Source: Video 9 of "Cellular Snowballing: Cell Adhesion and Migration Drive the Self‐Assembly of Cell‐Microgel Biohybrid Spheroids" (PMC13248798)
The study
The authors culture adherent mammalian cells with gelatin methacryloyl (GelMA) hydrogel microparticles (microgels) of three sizes, on flat non-adhesive dishes or in low-attachment round-bottom wells, and follow over days how cells and microgels arrange themselves.

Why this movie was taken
It is the microgel-free control for the round-bottom wells. Only NIH/3T3 mouse fibroblasts are present, in one well of a low-attachment U-bottom 96-well plate (methods: 200 µL per well at 600,000 cells per mL). Left panel: brightfield; right panel: the green (GFP) channel of the same field. The green signal is presumably from the cells, but the paper does not say which label was used for this movie. Imaged with an Incucyte S3, 4x objective, every 30 min for 5 days; medium was refreshed daily. The printed clock (days, hours, minutes) runs from 0d00h00m to 5d00h30m. Scale bar 1 mm (lower right); the last frame has another white bar above the clock, of unstated meaning.

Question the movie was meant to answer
How does the distribution of fibroblasts in the well change over five days without microgels, if at all?

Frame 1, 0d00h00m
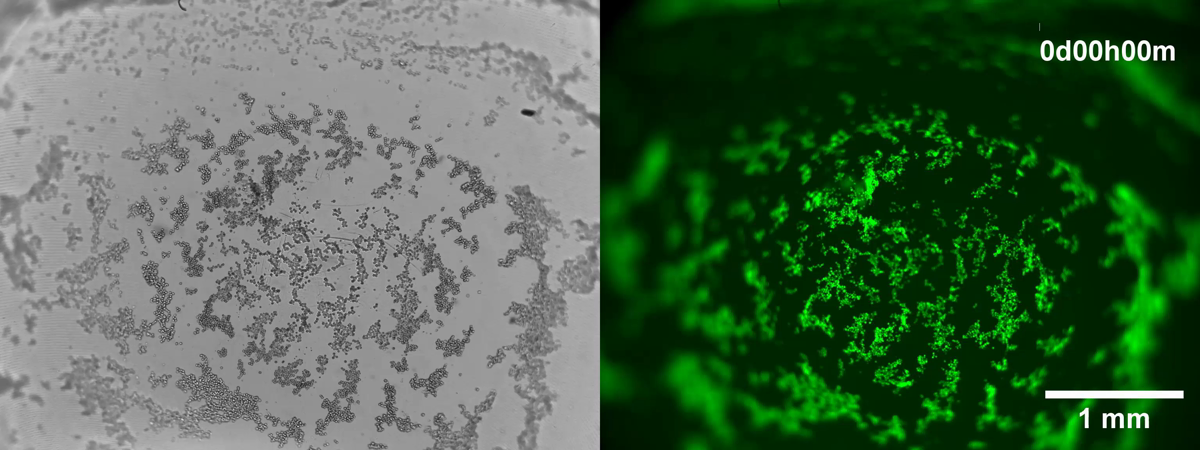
NIH/3T3 fibroblasts normally spread on a substrate, gripping matrix through integrins and pulling on it with actomyosin. The low-attachment well denies them that footing, and no microgels are present to replace it, so their main available partners are each other and whatever matrix they secrete. In other suspension cultures, fibroblasts first form loose aggregates and then compact into a tight spheroid, with N-cadherin and fibronectin-binding integrins both implicated (PMC7787963), while the round bottom helps collect them. Cells that fail to regain adhesion can die by anoikis. The movie asks which course they take on their own. Seeding was nominally 120,000 cells per well, but the cells cover only about 3-4 mm² of this field, roughly 10,000-20,000 if they lie in one layer; the rest must be stacked, outside the field or absent.

At the start, the fibroblasts have settled but not assembled into tissue. Individual round cells are still distinguishable, joined in loose chains and branched patches with bare well floor between them, and none show spread, spindle-shaped bodies. The fluorescent signal follows the brightfield clusters, supporting a cellular label. These open clumps probably reflect early sticking during settling, though incomplete dissociation before seeding could also produce them; nothing yet indicates contraction. Cells also lie far out toward the well wall, where they blur because the curved surface leaves the focal plane, so dim signal there does not mean weak expression.

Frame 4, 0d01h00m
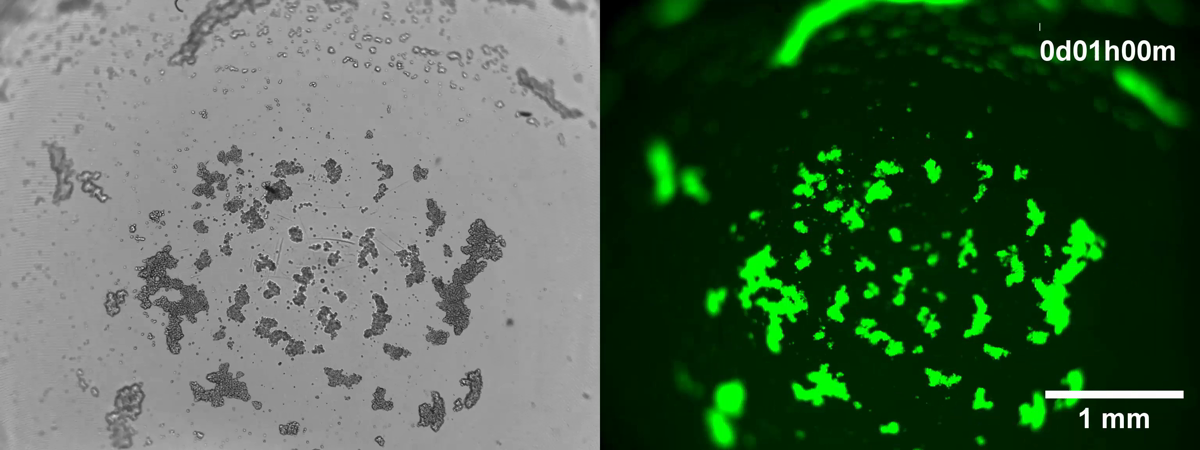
Within an hour, the fibroblasts have turned loose contacts into cohesive aggregates. The lacy chains have shortened and thickened into separate dense islands with smoother edges, leaving more bare floor between them. Because neighbouring chains draw into local clumps, cell-cell tension is a better explanation than settling alone. Adhesion molecules pulled by cortical actomyosin probably drive this; that speed suits existing machinery rather than proliferation. Which molecules act first is open: in fibroblasts released with trypsin-EDTA, N-cadherin was undetectable at first and returned over hours (PMC7787963), so if these cells were harvested that way, integrin-fibronectin links may carry the earliest contacts.

A second process moves whole clumps. Masses near the sides lie closer to the well centre, and two large neighbours that were still separate at 30 min are joined by 1 h. With little grip on the floor, they probably slide down the curved wall under gravity as they contract. A long aggregate has also appeared high on the wall, perhaps from outside the field.

Scattered single cells remain unincorporated. The brighter signal probably reflects cells packing and stacking, though focus also shifted, so it need not mean greater expression.

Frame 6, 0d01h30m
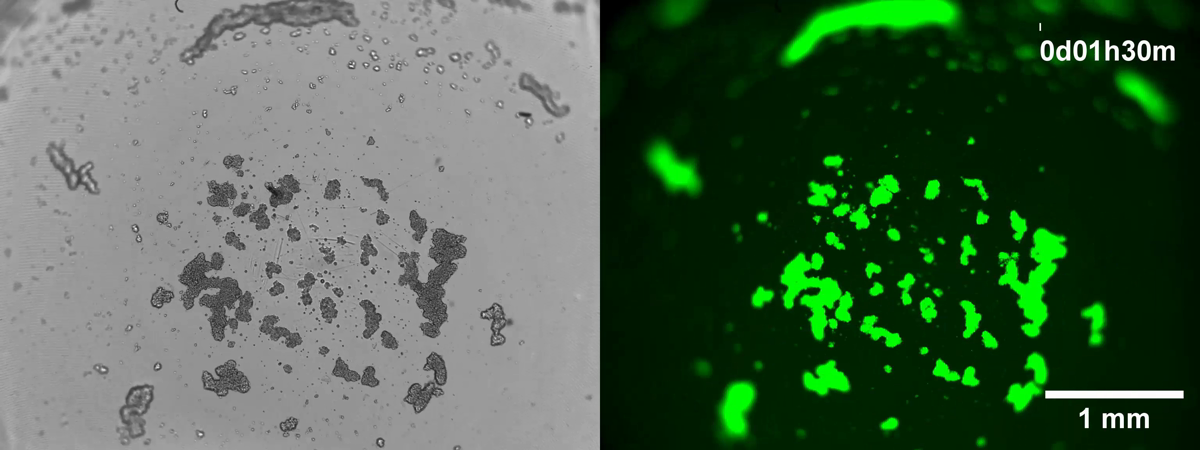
The fibroblast aggregates are now moving as whole bodies toward the bottom of the well, and transport outpaces reshaping. The two largest masses, on opposite sides, each travel roughly 0.25-0.3 mm inward while largely keeping their irregular outlines; central clumps move much less, and marks on the plastic stay put, ruling out stage drift. That is nearly 10 µm per minute, well above typical fibroblast crawling of about 1 µm per minute or less, which strengthens the case for passive sliding down the non-adhesive wall. The long wall aggregate also comes further into view, and another clump enters from the side.

This convergence creates new contacts: the large mass on one flank now touches a looser inner neighbour and a small clump at its lower end. Adhesion probably holds such contacts, though touching alone does not prove it. Smaller clumps have smoother edges, consistent with continuing cortical tension, but elongated and branched shapes show that compaction remains incomplete.

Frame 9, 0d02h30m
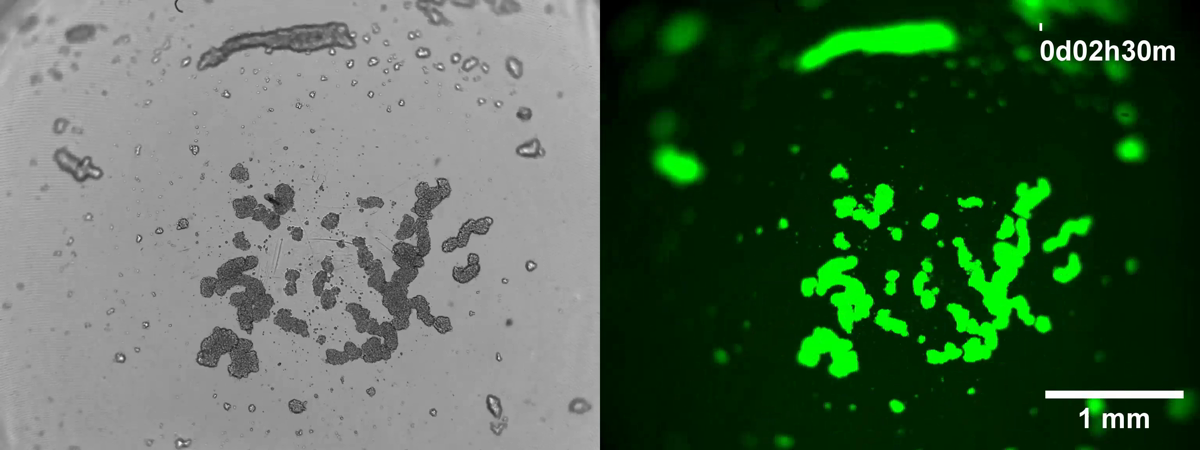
The fibroblasts are building a larger tissue by collision: clumps slide down the wall, meet others at the bottom and stay in contact. On one flank, arriving clumps extend the large mass at both ends, and it meets inner islands as it moves inward, forming a branched network over 1 mm long. Most of its roughly 0.2-0.3 mm shift comes in the last half hour, perhaps because newcomers add weight or push from upslope. On the opposite side, a wall clump has descended onto a lower neighbour, making an arch.

The loose neighbour first touched at 1h30 has travelled with the mass without separating, favouring adhesion over mere contact, though pushing could contribute. Probably cadherin and fibronectin-integrin links form quickly, while cell rearrangement and actomyosin-driven rounding lag: notches, arms and a small gap still mark the joined pieces. Smaller central clumps move less, but some have paired. The long wall aggregate is narrower and lower, consistent with compaction and sliding, although sharper focus also trims its outline.

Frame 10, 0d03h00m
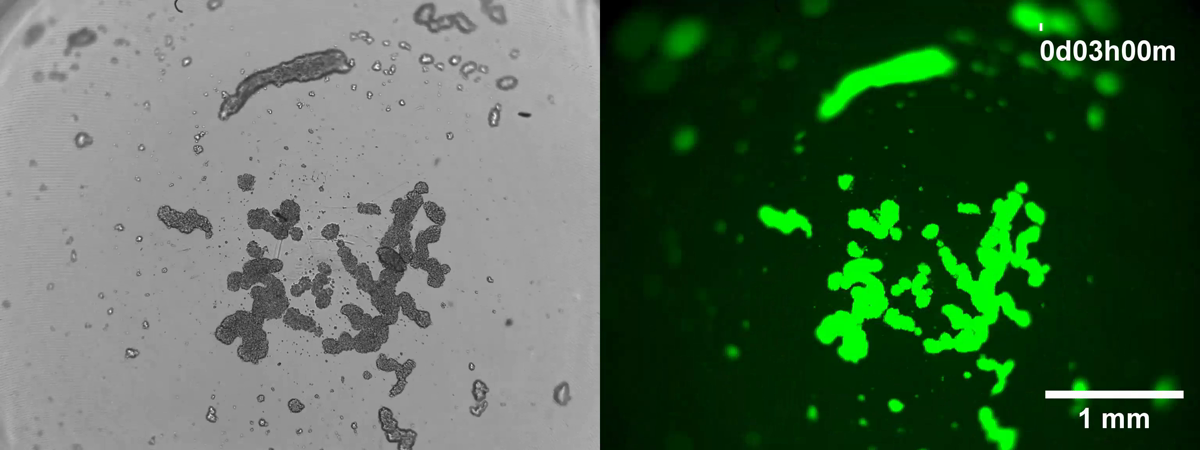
The fibroblast tissue keeps growing by capture, and descending clumps now dock directly onto established masses. On one flank, two separate outer pieces have come to rest against the branched network. On the other, the arch has joined its upper neighbour into one lobed mass. Both masses move inward by roughly 0.1-0.2 mm, while tiny specks on the central floor hold their positions, so this is not drift.

A side-wall clump of matching shape apparently travels about 0.9 mm, near 30 µm per minute. If it is the same clump, its speed strongly supports gravity-driven sliding, fastest on the steep wall. Two new clumps also arrive from another side, and the long wall aggregate descends, tilting.

Fusion still trails contact. The network's internal gap has shrunk to a small hole, and junctions are filling in, probably as cadherin and fibronectin-integrin contacts widen under cortical tension, though pushing by newcomers could also close it. Persistent arms and lobes show that rounding remains slow.

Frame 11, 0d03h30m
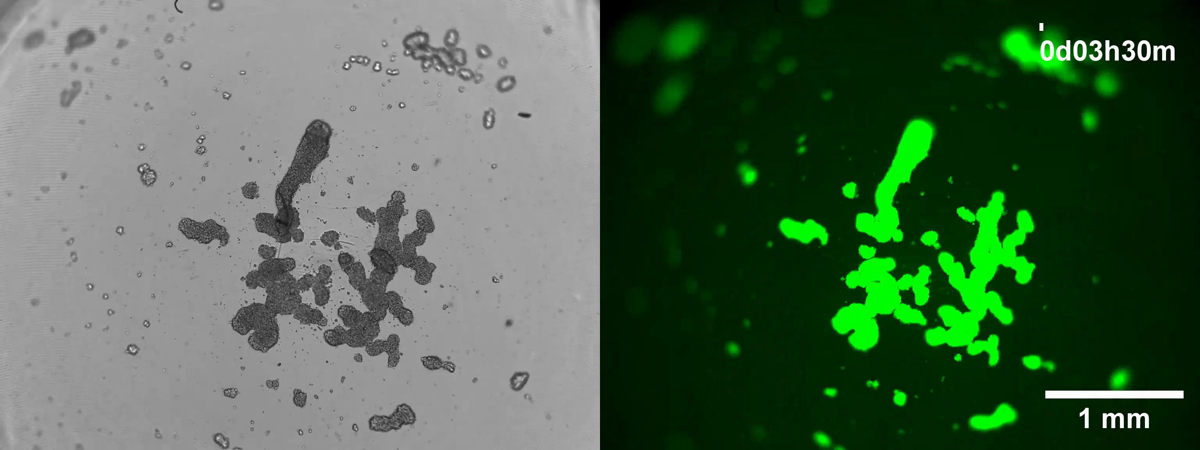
The long wall aggregate has slid into the central tissue, adding about 1 mm of preassembled fibroblasts in one step. Its narrow end leads, travelling roughly 0.9 mm (about 30 µm per minute), while the thick end drops about 0.5 mm and the body swings by some 45°. It turns nearly as a unit, so its cells are mechanically coupled; its distinctive shape makes this firmer evidence for gravity-driven sliding than the earlier match. The narrow tip overlaps an upper central clump, darkening the brightfield there, so it probably rests partly on top; fusion is not yet shown.

Capture continues elsewhere. A forked clump docks at the lower end of the branched network, the two side masses shift inward by about 0.1 mm, and one reaches the small central cluster. Contacts also widen: the network's hole is almost closed, and the gap beneath the arch has narrowed to a slit, probably through adhesion and cortical tension, with compression from converging neighbours possibly helping.

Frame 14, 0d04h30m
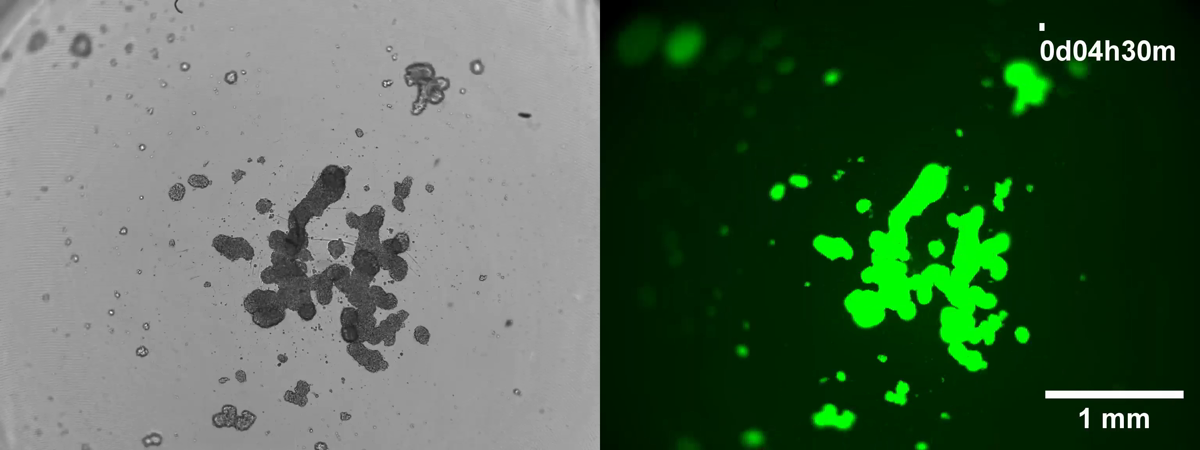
The fibroblasts have joined their two side masses into one branched tissue through the small central cluster. The bridge is in place by 4h00 and persists at 4h30, while the upper central clump, carrying the long aggregate, meets one mass and the gap between them closes to a faint seam. Contact is reliable here; fusion is inferred from this seam-filling.

Descent is slowing: the long aggregate's thick end drops roughly 0.2 mm by 4h00, then about half that, as expected when a sliding body reaches shallower floor and meets resistance. Its exposed length shortens by about a quarter, probably through actomyosin compaction, though overlap or tilting could contribute. Arms on the opposite mass become stubbier, and dark, rounded overlaps suggest that converging clumps are also piling up.

Assembly starts upslope too: a scattered group on the wall draws into one lobed body while sliding inward, so some clumps merge before reaching the bottom. Another clump docks at the network's lower end, but one in the central pocket stays separate.

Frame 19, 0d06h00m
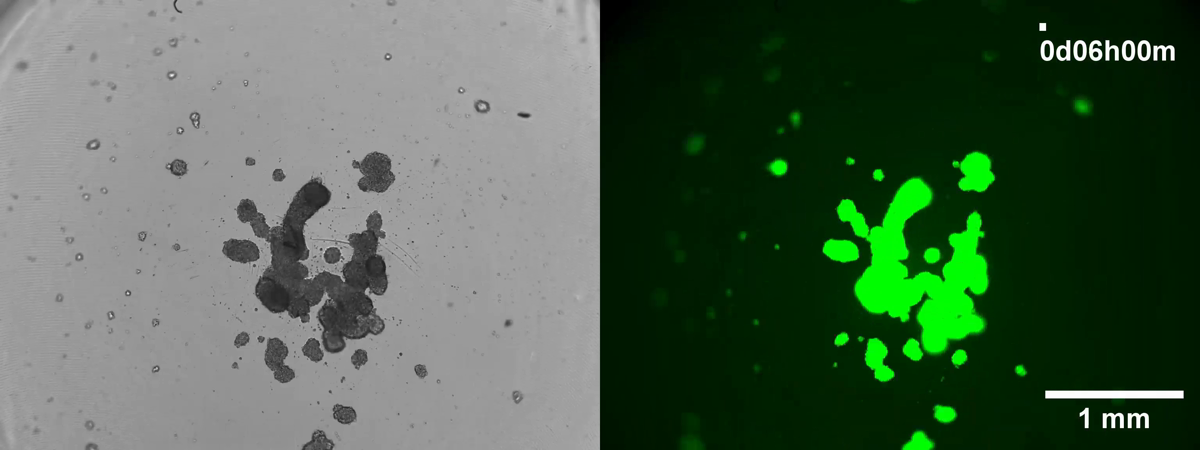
The fibroblast tissue is now consolidating: its joined arms draw in and pile up, while new clumps keep docking. Although it has gained cells, its outline shrinks from about 1.2 to 0.95 mm across. The lower tail swings inward and tucks against the mass, the gap beside the bridge closes, and side lobes blunt. Actomyosin tension probably shortens and folds these arms, helped by converging neighbours pushing inward; darker overlaps and defocused lobes suggest that tissue rises into the third dimension, so a smaller footprint need not mean lost cells.

One wall clump barely moves for an hour while its forked body rounds up, then slides about 0.7 mm between 5h30 and 6h00. Compaction may have freed a weak hold on the wall, so slowing descent describes pieces near the floor rather than all clumps.

Recruitment continues as a small elongated clump caps one arm and a chain formed upslope reaches the opposite flank. The central-pocket clump remains separate, evidence that proximity alone does not ensure fusion.

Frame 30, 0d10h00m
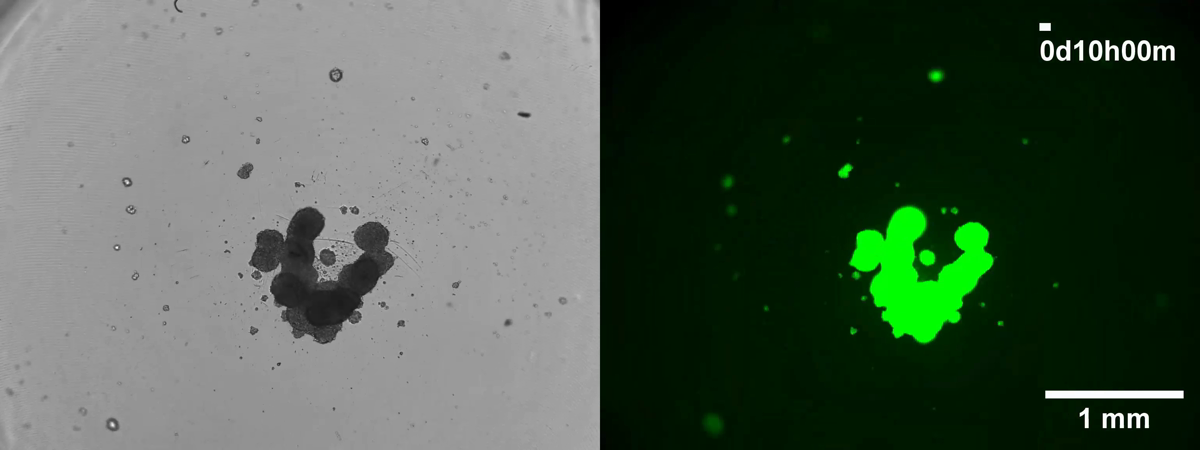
The fibroblasts have nearly used up their nearby large clumps, and assembly shifts from delivery to consolidation. Most transport happens by 7h00, when lower-wall clumps slide several hundred micrometres and dock. By 8h00 their seams have largely filled in; later arrivals are mainly small pieces and single cells.

Slower fusion continues between bodies already in contact. Two elongated outer clumps on one flank become a bilobed body, then nearly one rounded mass by 10h00. Opposite, a lobed clump rounds up, reaches the arm beside it by about 8h00, and broadens that junction over the next two hours. Spreading adhesion and actomyosin tension probably drive both changes. The main tissue shortens from about 1.2 to 1.0 mm despite gaining cells, and its darkening in brightfield supports thickening or packing.

Its horseshoe shape persists, so rounding the whole tissue lags local fusion. The central clump still sits isolated in the pocket: without contact, cell-cell adhesion has nothing to pull on.

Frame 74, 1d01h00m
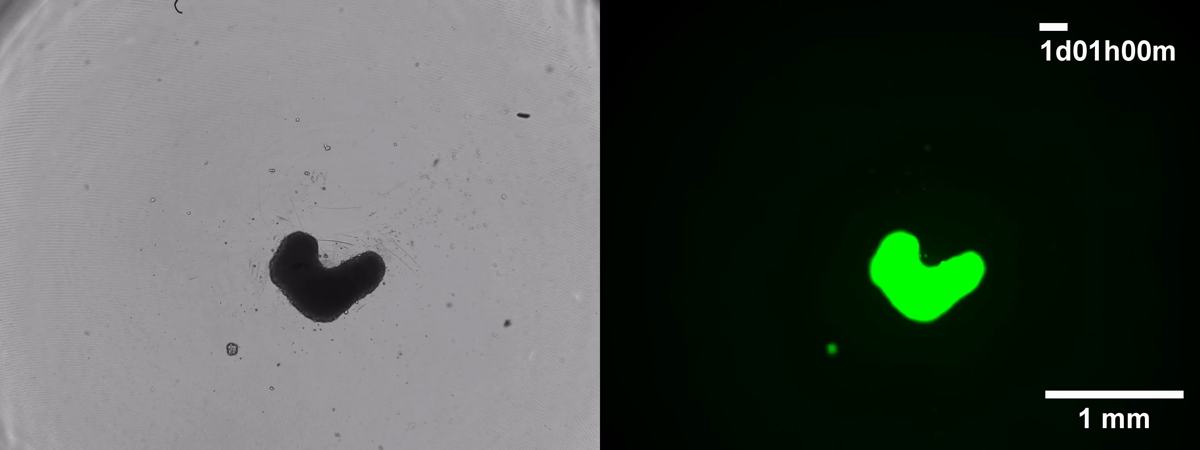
The fibroblasts have closed their local contacts into one smooth, continuous tissue, which now contracts as a whole. The outer flank body merges in steps: docked behind a seam at 12h30, marked by a notch at 15h00, only a low bulge at 20h00, then flush by 22h30. Scalloped edges smooth over similarly, probably as cells trade neighbours and cortical actomyosin minimises exposed surface.

The pocket clump is finally captured. By 12h30 another small clump bridges it to an arm; by 13h30 it is a knob on that arm, later absorbed, supporting contact as the missing step. Further small clumps then enter the cleft and most join its walls by 1d00h.

The tissue shrinks from about 1.05 × 1.0 to 0.85 × 0.67 mm and turns almost opaque, suggesting compaction or thickening, though cell loss cannot be excluded. The persistent V shape shows that whole-body rounding remains slow. Few loose cells remain, whether captured, dead or removed with medium. One wall clump, stationary until 1d00h00, moves about 1 mm inward within the next hour, just as loose material across the floor is rearranged; a medium change probably dislodged it.

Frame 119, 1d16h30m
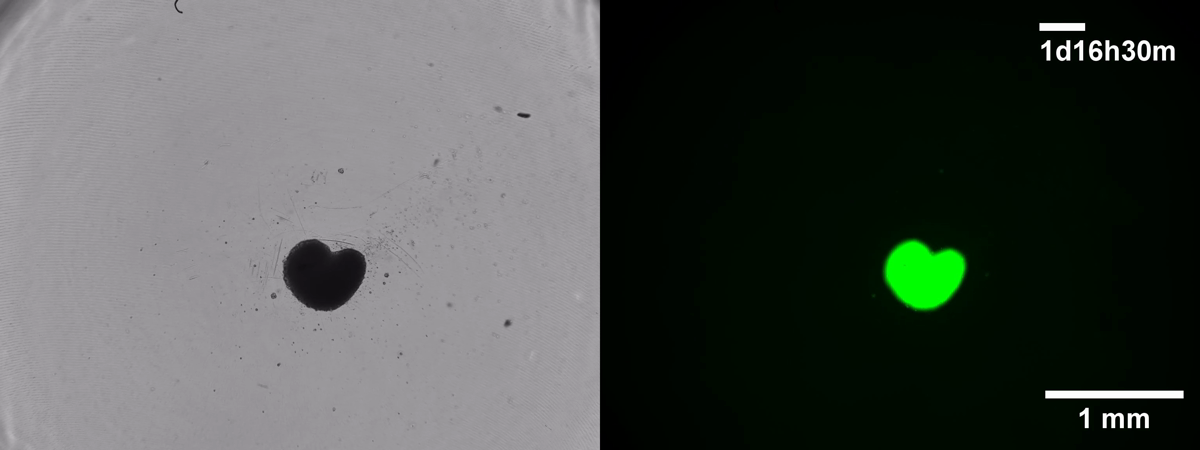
The fibroblast tissue is now rounding up as one body: its two arms draw together and the cleft between them narrows from a wide V to a distinct notch, leaving a heart-shaped outline. The body shrinks steadily from about 0.84 × 0.67 to 0.60 × 0.52 mm, losing more width than height, so this is reshaping as well as shrinkage. Cortical actomyosin and cell-cell adhesion probably act together like a surface tension, as cells rearrange to bury exposed surface. In other cell aggregates such flow takes longer in larger bodies, which fits here: the clump that left the wall docks by 1d03h30 and is flush by about 1d11h30, while the main cleft persists. A few smaller bodies still lie free nearby.

The smaller outline shows that any proliferation does not expand the footprint. Packing, upward thickening and cell loss remain possible; the opaque body and saturated signal cannot separate them. At this size, oxygen and nutrients probably run low in the core, but core death is not visible.

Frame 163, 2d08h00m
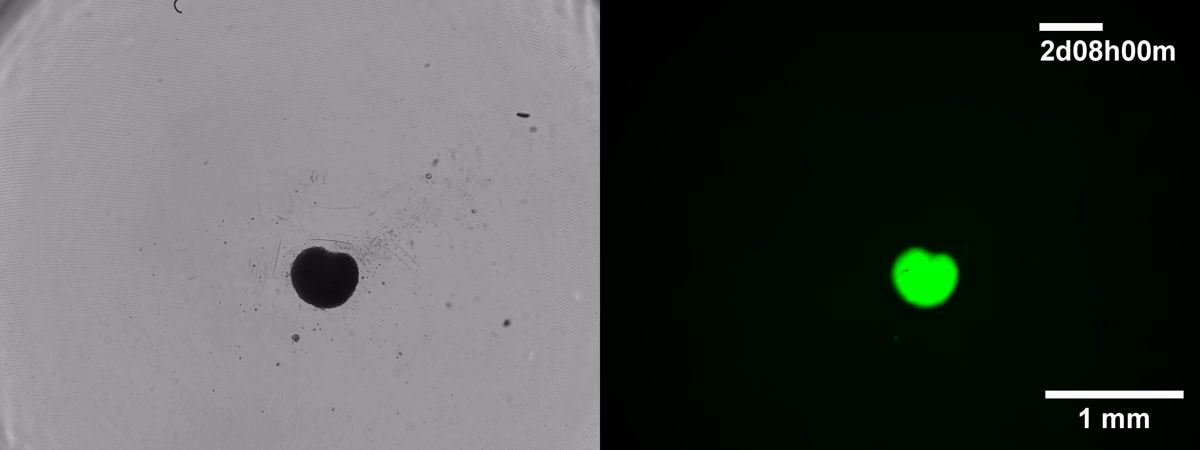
The fibroblast tissue keeps rounding and compacting, but more slowly. Its outline falls from about 0.60 × 0.52 to 0.54 × 0.48 mm by 2d00h30, then to about 0.49 × 0.45 mm. The lobes blunt and the notch shallows gradually without vanishing, as expected if cell adhesion and cortical tension bury the last exposed surface.

The tissue loses roughly a quarter of its projected area, so constant volume would require it to thicken by about a third. Tighter packing can supply some of this loss, but continued shrinkage as rounding nears completion makes cell loss or cell shrinkage more plausible.

A small dark spot near one side persists and lengthens in the fluorescent signal, and the margins look softer. This could mark local cell death, a surface fold or overlying debris; focus may also soften the edge. One dim particle beside the body ends about 0.2 mm away, so it was not firmly attached.

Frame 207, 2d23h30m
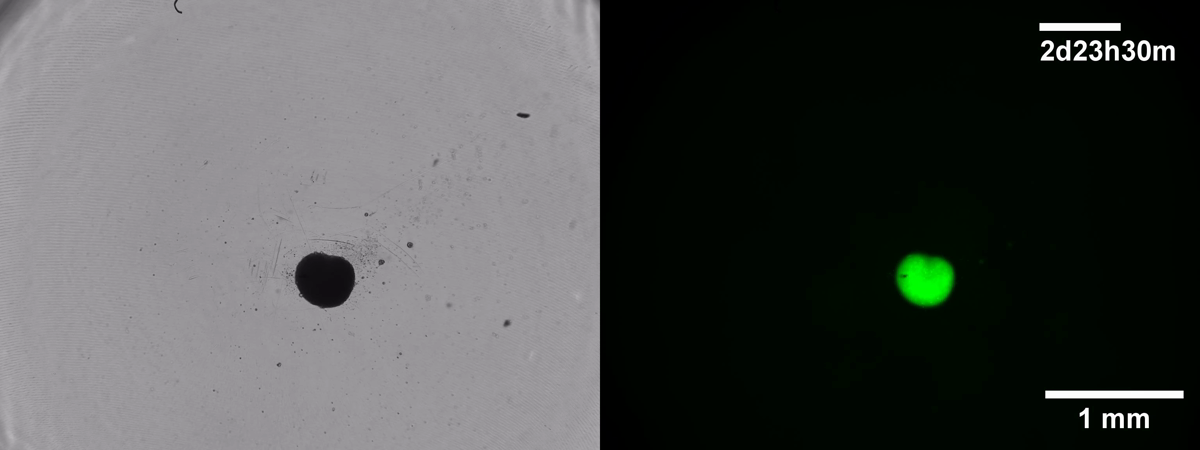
The fibroblast spheroid keeps shrinking while its shape changes little: its outline falls from about 0.48 × 0.44 to 0.43 × 0.40 mm, and the notch shallows further without vanishing. Nearly equal loss in both directions fits overall volume loss through packing, cell shrinkage or death better than continued lobe fusion, although hidden thickening could still compensate.

The fluorescent signal fades steadily throughout the interval: the saturated share of the body's interior falls from about 90% to near 35%, exposing dimmer tissue beside the notch. Stressed or dying cells, reduced expression, bleaching or label dilution could explain this, and a focus shift could contribute. The dark side spot stays fixed to the body, favouring a surface fold, local defect or attached debris over a loose speck.

Small-scale capture continues. The previously detached particle reaches the spheroid by 2d10h30 and soon loses its separate outline, so it probably merged or slipped underneath. Two faintly labelled bodies descend from the wall toward the tissue without docking; the farther one averages roughly 1.2 µm per minute, compatible with slow sliding or crawling. Fine specks without visible label also begin to accumulate on the open floor, up by about half.

